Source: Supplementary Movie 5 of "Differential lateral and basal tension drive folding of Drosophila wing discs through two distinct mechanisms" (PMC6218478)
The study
The authors culture wing imaginal discs from Drosophila larvae, film two neighbouring folds of the hinge region, the hinge-hinge (H/H) and hinge-pouch (H/P) folds, and test which mechanical forces shape them.

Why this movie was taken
It is part of testing the role of the extracellular matrix. A disc dissected 76 h after egg lay is filmed live after collagenase, an enzyme that digests collagen, is added to the medium (0.02% per the methods). Indy-GFP marks cell membranes and Vkg-GFP marks Collagen IV; both appear in the same grey channel. Top panel: apical X-Y view. Bottom panel: Y-Z cross-section, by the paper's convention with the apical side of the columnar cells up. Green arrow: H/H fold; purple (magenta) arrow: H/P fold; the arrows have the same image positions in the first and last frames. The printed clock runs from 0 to 81 min after collagenase; 28 frames, so about 3 min apart if evenly spaced. Scale bar 10 µm.

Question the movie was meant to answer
Does collagenase change the Collagen IV signal, the shape of the disc and its cells, or the folds, and if so when and where?

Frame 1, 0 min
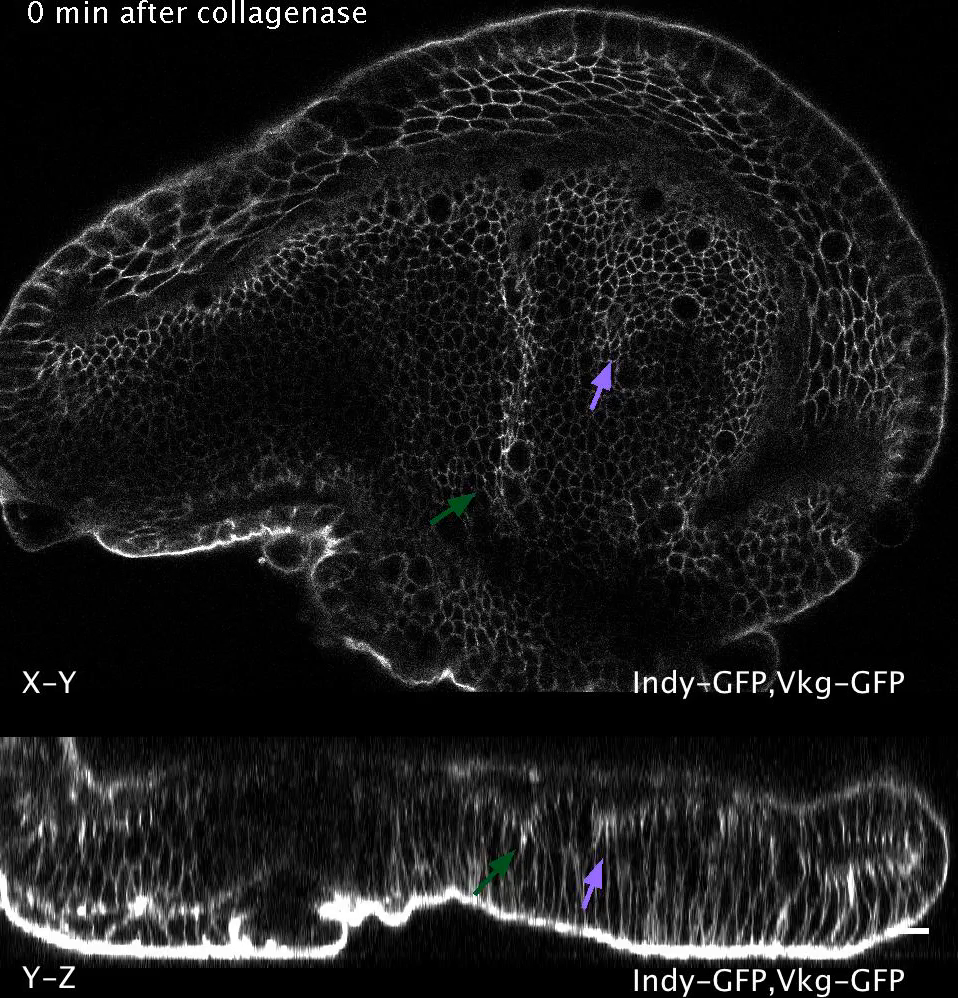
The wing disc is a flattened epithelial sac: tall columnar cells form one face, a thin peripodial layer covers their apical side, and a basement membrane rich in Collagen IV lines the outer, basal surface. This matrix anchors the cells and resists their tendency to shorten and spread. In wing discs generally, it is held under tension and helps keep the columnar cells tall and narrow. Collagenase will test whether this restraint shapes the disc and helps drive folding.

At time zero the matrix appears intact. In cross-section, a continuous basal band far outshines the lateral membranes, so most of its signal is probably Vkg-GFP, although Indy-GFP shares the channel. The band looks saturated, so early collagen loss could go unnoticed. Toward the notum, extra bright material beside the basal layer may be matrix around myoblasts or trachea.

Folding has begun modestly. The H/H fold is a narrow line of concentrated apical membrane with a slight apical dip, and the H/P fold is fainter. The hinge's basal surface already arches up to about 14 µm above the pouch floor, peaking just notum-side of H/H, so cells under the H/H dip are only about 20 µm tall against about 30 µm in the pouch. Large round apical outlines are probably cells rounding up for mitosis, suggesting that the tissue is still proliferating.

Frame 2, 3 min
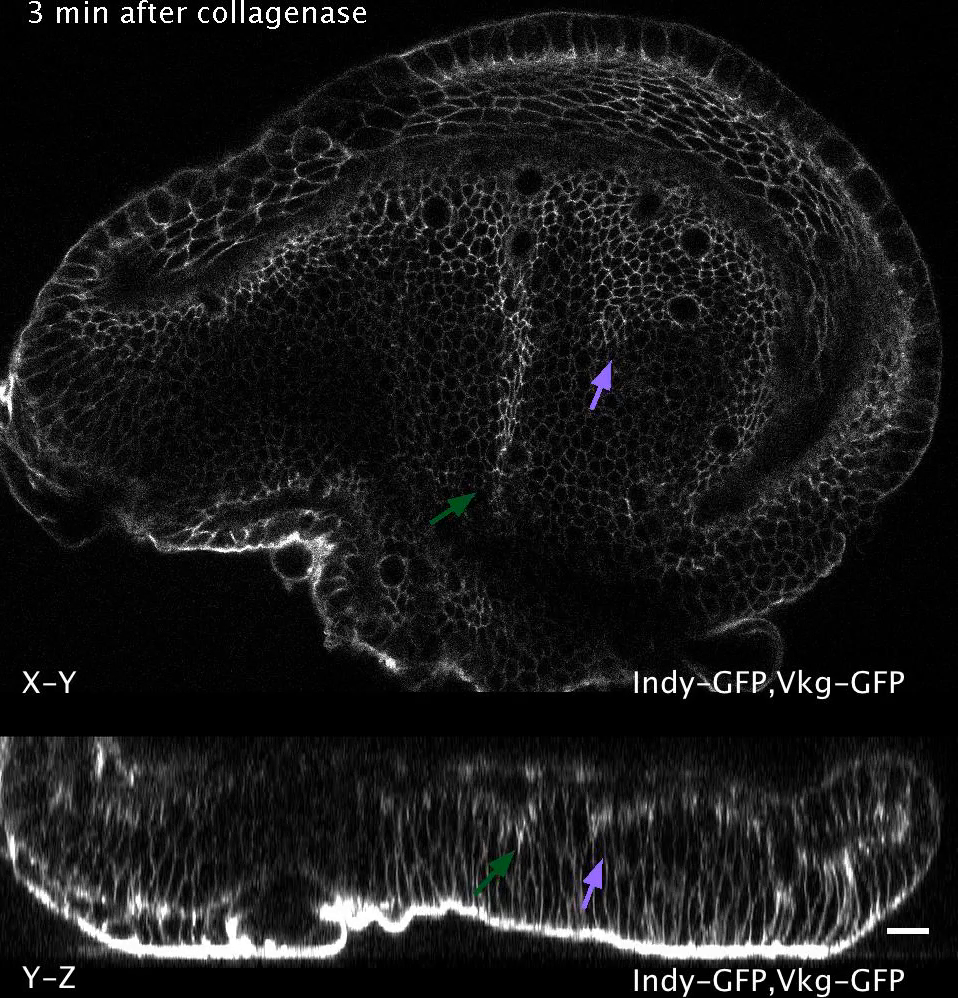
The disc margins and the hinge base both respond within three minutes, before any clear change in the apical folds. In cross-section, the basal surface now sweeps up toward the apical side at both the notum and the far pouch end, where it had been flatter, and the disc outline draws in slightly. This curling is what a sheet would do if its basal side were freed to expand. In other work collagenase also curls the disc toward its peripodial side, explained either by peripodial pull (PMC7480841) or by apical myosin contraction (PMC9984492); this movie does not separate them.

Collagen IV also appears to be weakening first at these exposed edges: the basal band is thinner and patchier at the notum end, and the bright rim of the disc has faded, most strongly beside the notum-hinge notch, although tilting of the margin through the optical plane could contribute. Beneath the central hinge and pouch, the band remains continuous and probably saturated, so partial digestion there cannot be excluded.

The hinge's basal arch has already sunk by about 3 µm toward the level of the pouch floor, which does not move. The matrix there may be slackening before its signal visibly falls, or the curling edges may press the hinge down. The pouch cells keep their height, and the H/H and H/P folds remain shallow apically.

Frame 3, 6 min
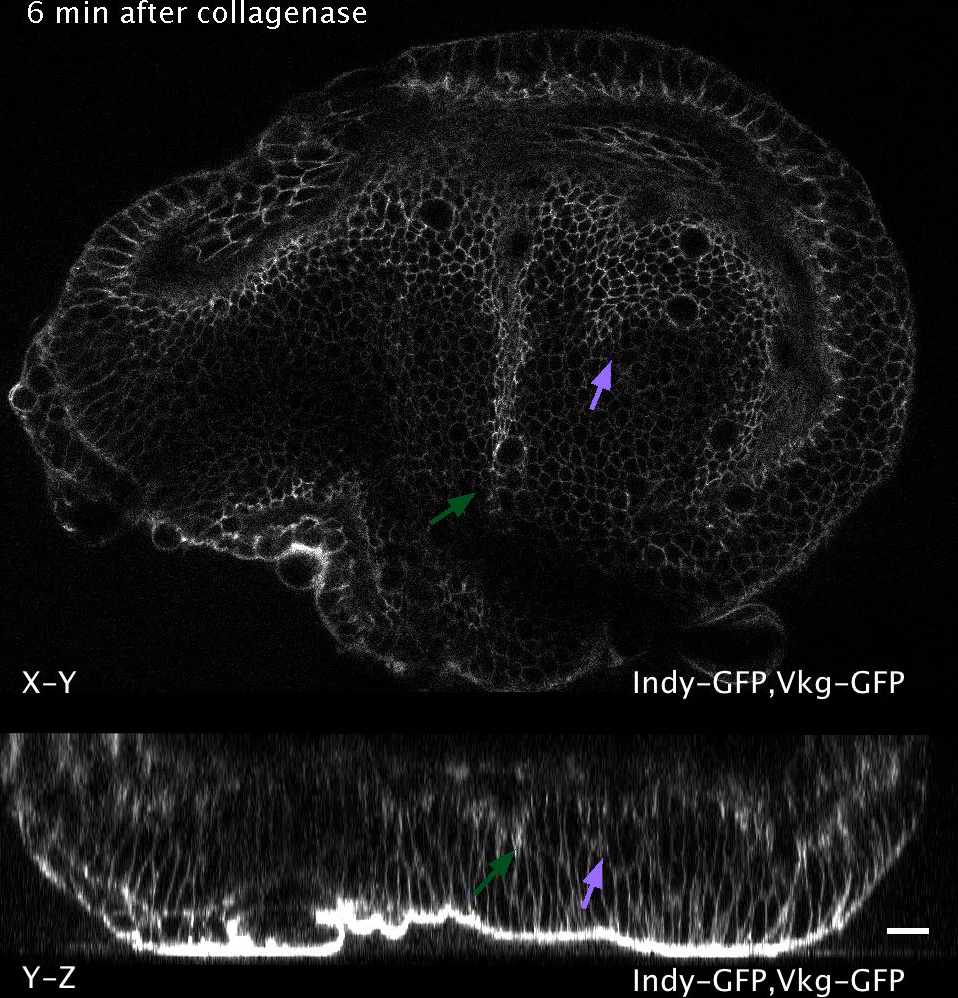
The disc keeps curling from its edges while the hinge settles at its centre. In cross-section, both ends rise more steeply toward the apical side and the outline draws in further. Continued curling makes a one-off settling after enzyme addition less likely, though contraction on the peripodial side remains possible.

Matrix loss at the margin is now clearer. Beside the notum-hinge notch, the smooth, bright, probably Collagen IV-rich edge has dimmed and broken up, and rounded cell outlines bulge where it ran straight. Cells there have probably lost a taut sheet that held them flat, although tilt may also bring different cells into the plane.

Under the hinge and pouch, the basal band remains bright and continuous, and the pouch cells stay tall. Yet the hinge's basal arch keeps sinking, by another 3 µm or so, and is now little more than half its starting height, while the pouch floor stays level. The response therefore includes the hinge base as well as the margins, perhaps because the weakening matrix no longer holds it bent, or because the curling edges push it down. The H/H apical line looks slightly narrower, with a rounded, probably mitotic cell within it, but neither fold has clearly deepened apically.

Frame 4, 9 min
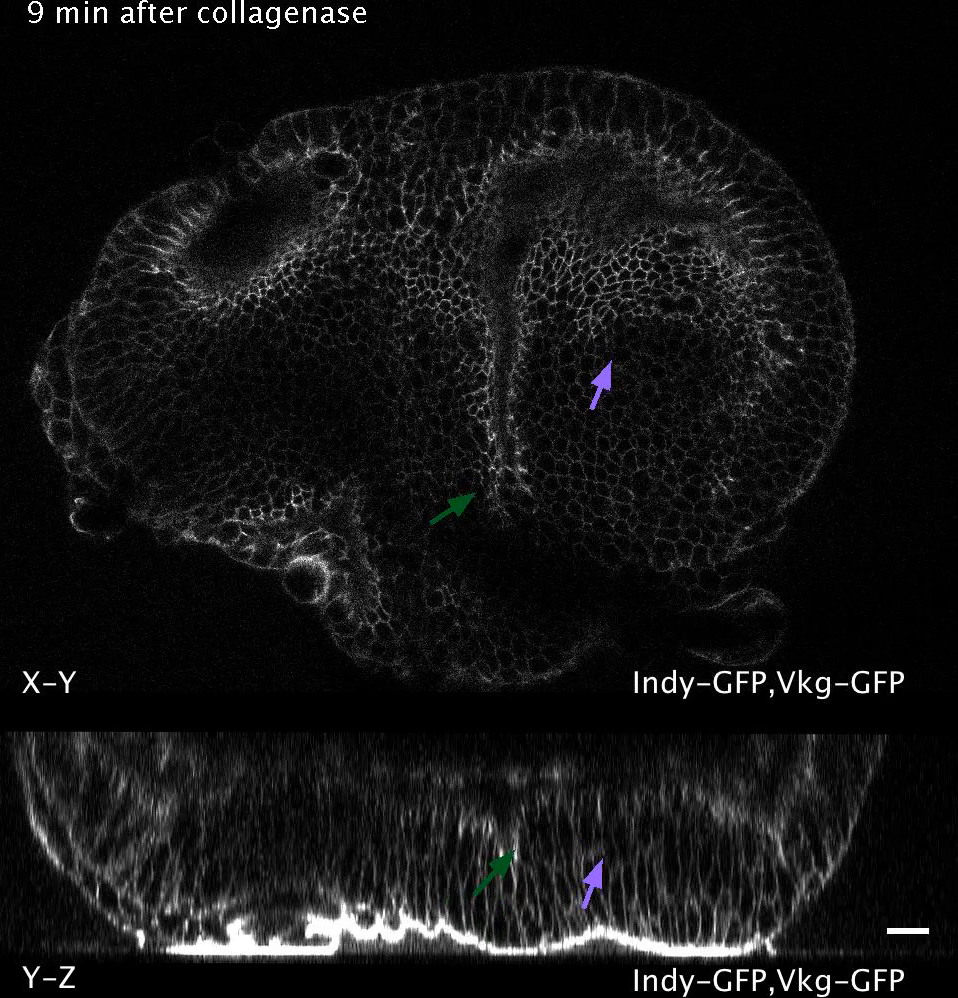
The disc is now contracting fastest and the hinge arch is almost lost. The outline has shrunk by about 12%, more than in either earlier interval, and in cross-section both ends turn up almost vertically, as expected if the basal side has lost restraint. Along the pouch margin nearest the notum-hinge notch, the smooth marginal line, probably Collagen IV-rich, has largely gone and individual cell outlines now bulge there. The bright basal band is also shorter and broken at its ends, though it persists beneath the centre.

That remaining matrix is changing shape. Toward the notum it is more ruffled, suggesting it has slackened or is being compressed as the disc draws in. The basal surface beneath H/H has now sunk nearly to the pouch floor, leaving a shallow arch under H/P, where the distal shoulder of the original rise lay.

The H/H fold now appears as an open groove between two rows of apical outlines. Its apical notch is only slightly lower in cross-section, while its base has dropped about 8 µm since the start, so the cells beneath it have probably lengthened. Tissue descending through the imaging plane may explain much of the opening in the apical view. H/P remains shallow, and the central cells have not clearly shortened.

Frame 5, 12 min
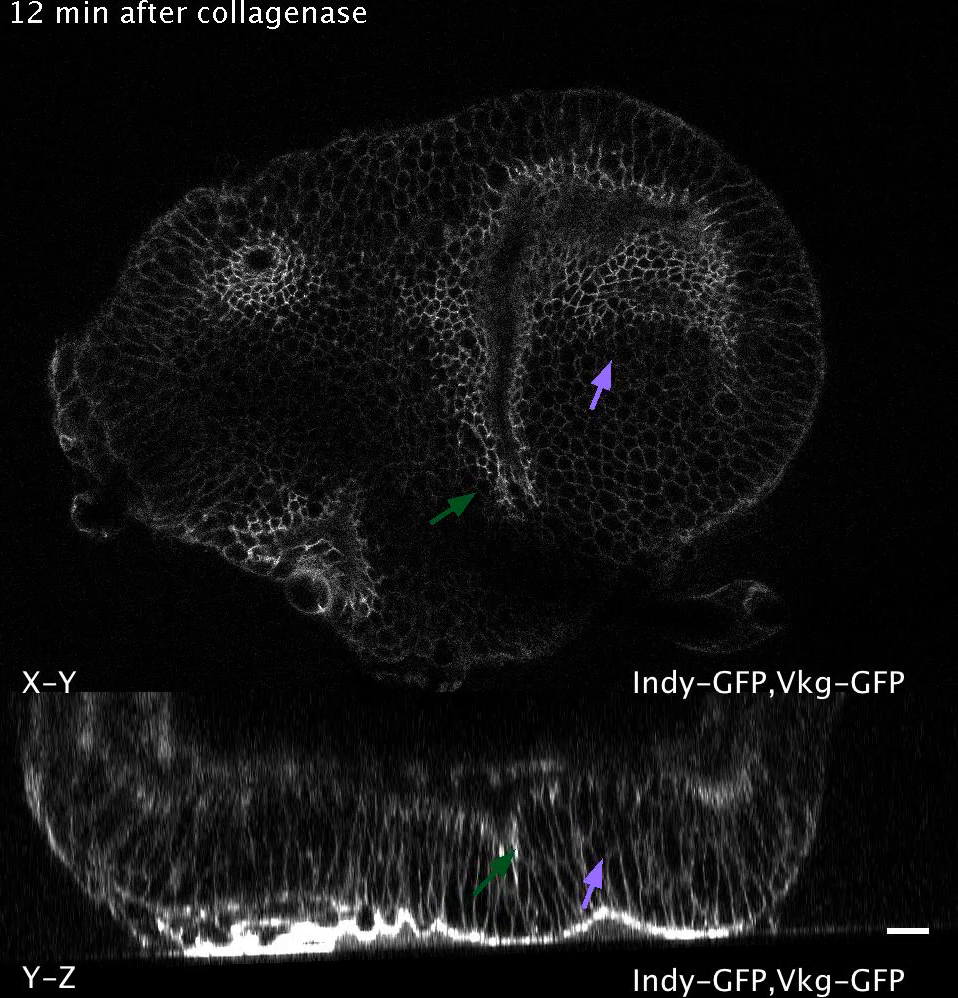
Collagenase is now visibly eroding the matrix beneath the centre. The basal band under the hinge and pouch, thick and saturated at 9 min, has thinned and its distal end fades out, so Collagen IV is probably being lost there. The notum keeps a thick, ruffled deposit, perhaps because it started with more matrix.

The disc still draws in on all exposed sides, and both ends now stand nearly upright. The pouch-margin cells fan around a cupped apical surface, with apices crowded and bases spread, as expected if basal restraint is failing. In the notum, the apical opening has shrunk to a small pore ringed by crowded apices; closure by curling, or a plane nearer the cup's floor, could explain this.

Beneath H/P, the basal arch has become narrower and more peaked, while its apical side remains shallow. H/H stays an open groove without clear deepening, and central cells remain tall. The section's new tilt is probably realignment, since the substrate line tilts too.

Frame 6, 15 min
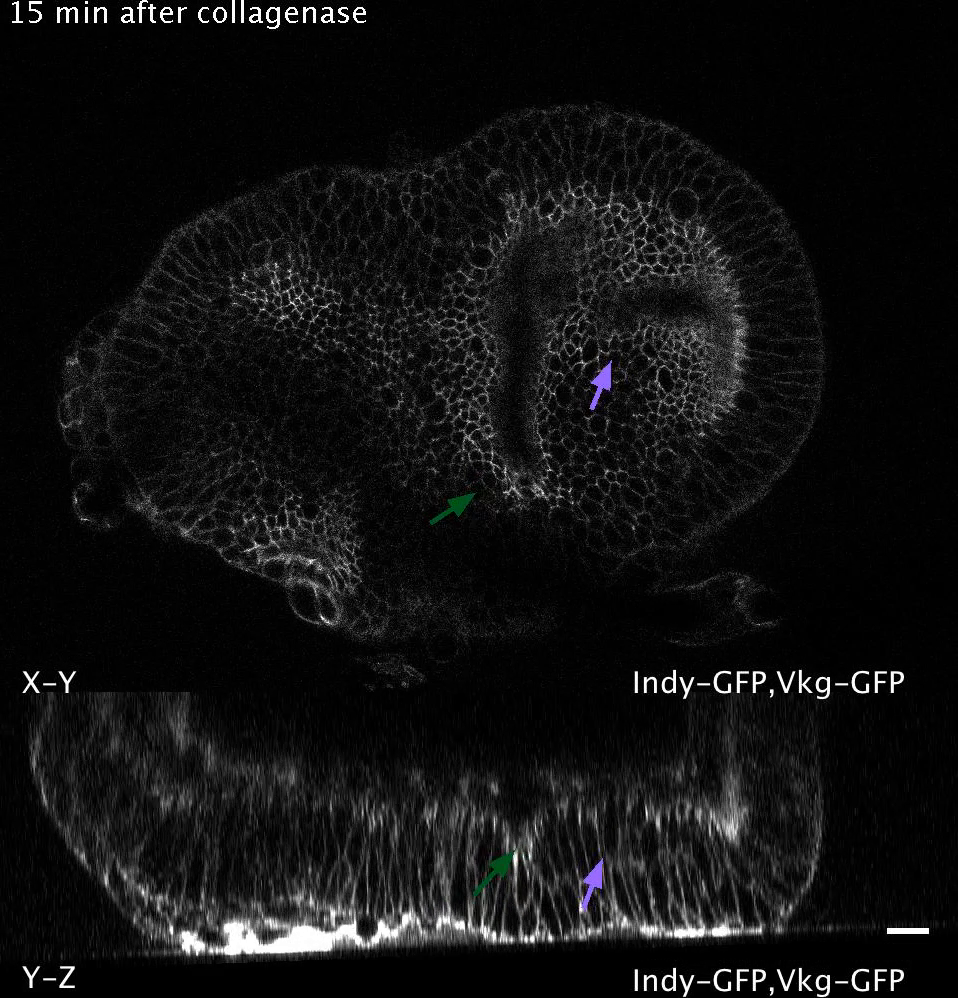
The central matrix is giving way. The continuous band under the hinge and pouch has broken into thin, separate patches, a clear loss of Collagen IV signal, while the thicker notum deposit persists. The basal arch beneath H/P has almost flattened, as expected if a compressed, buckled matrix sheet no longer bends the cells' bases; a slightly shifted section could contribute. The arch therefore looks like the last remnant of the hinge's original basal rise, briefly sharpened during digestion, rather than a developing basal fold.

Pouch and hinge cells now show the first hint of shortening: their apical surface sits lower while their bases stay near the substrate, and pouch apices come into the X-Y plane. Beneath H/H, some cells look broader toward their bases, and the apical notch is a clearer V, though only marginally deeper. H/P remains shallow.

The disc keeps rounding up. Its margin has drawn in at the hinge, making a new concavity between notum and pouch, and crowded apices have replaced the notum's pore.

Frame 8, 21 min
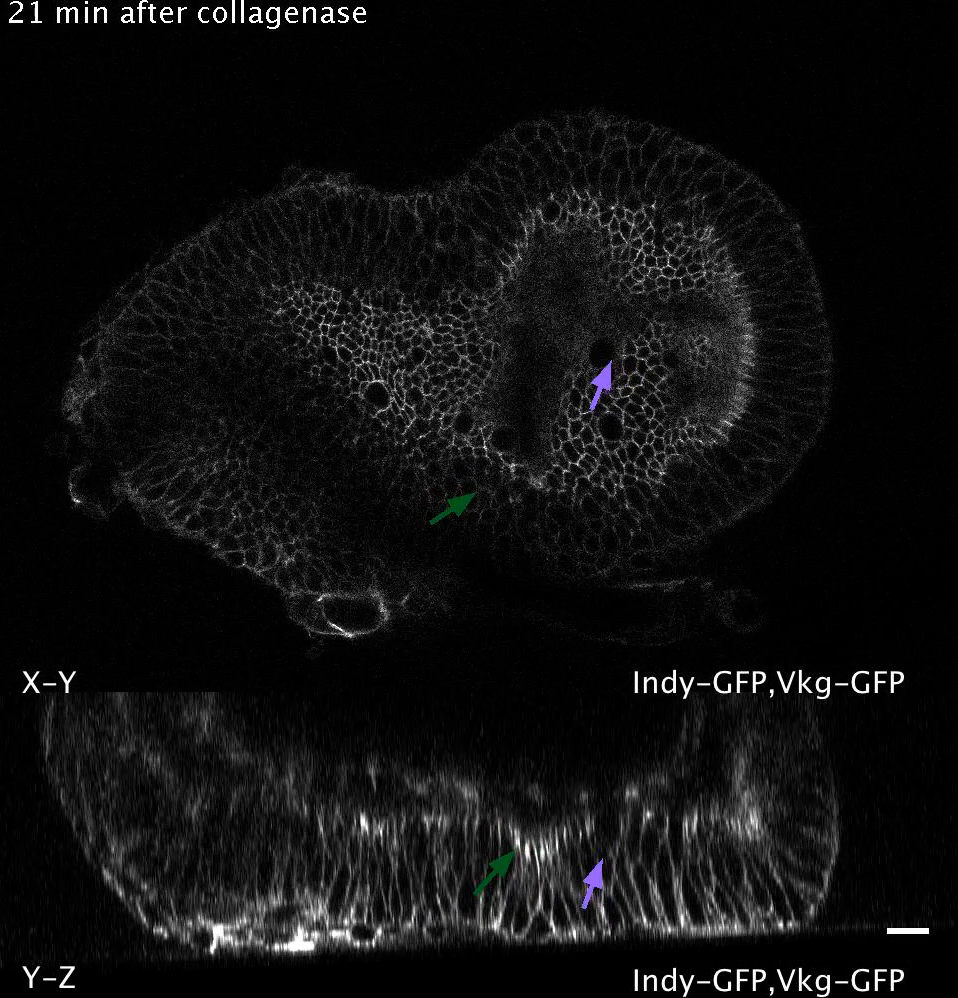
Collagenase has now stripped most of the visible Collagen IV from beneath the hinge and pouch. The remaining basal patches thin further by 18 min, and by 21 min a fine line little brighter than the lateral membranes is left. The notum's thicker deposit is also breaking into small clumps, consistent with its simply taking longer to digest.

With that restraint gone, the columnar cells relax modestly rather than collapse. Their apices sit slightly lower over an unchanged base, supporting the shortening suspected at 15 min, and distal pouch cells splay their bases outward. The disc's length has stopped shrinking, so the fast curling phase seems to be over.

At H/H, the apical notch widens from a V into a broader trough with splayed bases below, but its floor barely descends. Matrix loss is probably spreading wedge-shaped cells there without yet driving deep invagination. H/P remains shallow. Large round apical outlines, probably mitotic cells, suggest the epithelium remains viable.

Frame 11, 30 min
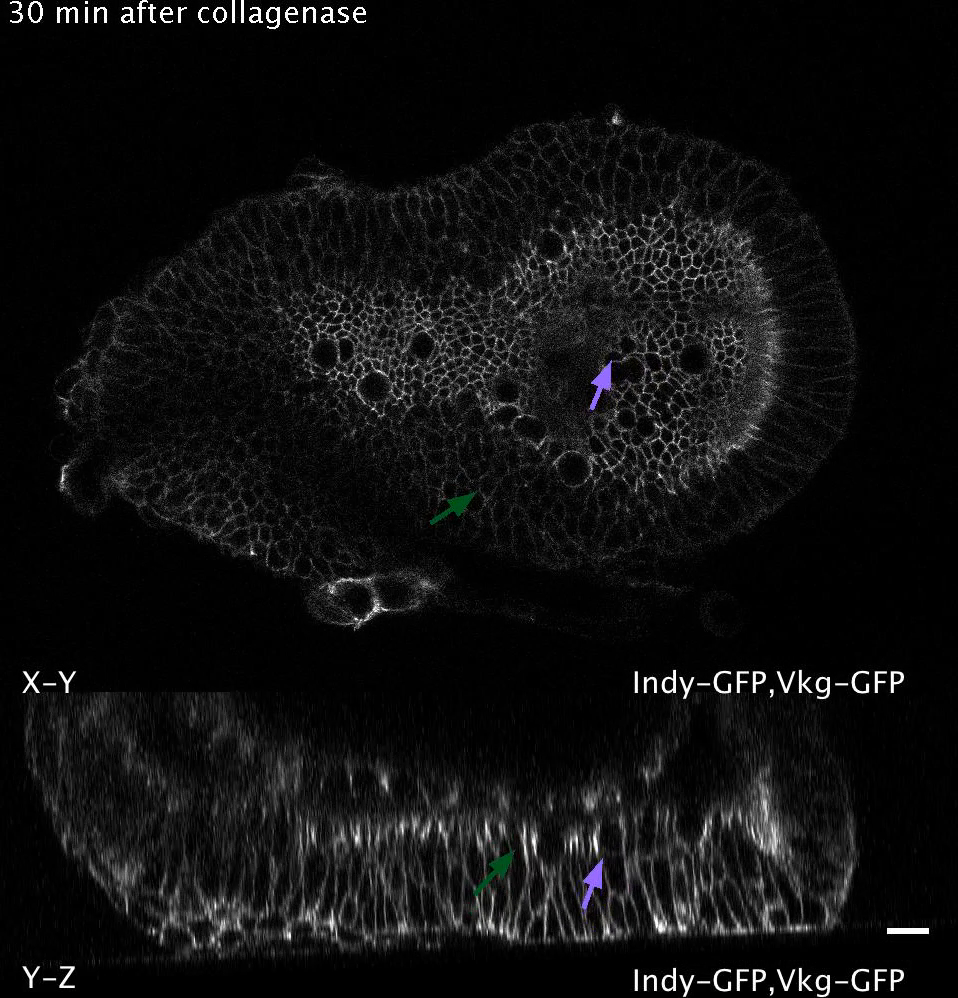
Collagenase finishes clearing the visible Collagen IV, and the disc stops drawing in and begins to lengthen toward its pouch end. The notum's bright basal clumps are lost mainly by 24 min, leaving outlines little brighter than cell membranes; this supports the idea that a thicker deposit simply took longer to digest. The pouch end then advances by about 6 µm while the notum end barely moves and the outline's area stays the same, so this is elongation along the hinge-pouch axis rather than spreading in all directions. Probably the matrix first failed at its edges, letting the disc curl, and its complete loss now lets the pouch extend.

The columnar cells shorten a little more, and their apices become more level. At H/H, the trough becomes shallower and less distinct, and it shifts by several µm toward the pouch, away from its fixed arrow, while apical outlines fill in the hazy gap between hinge and pouch. Matrix loss is therefore not deepening this fold so far, although rounded cells at its apical side interrupt its outline. H/P still shows no clear fold.

More large round apical outlines appear, several clustered near the hinge. They are probably mitotic cells, though rounding caused by the treatment is possible.

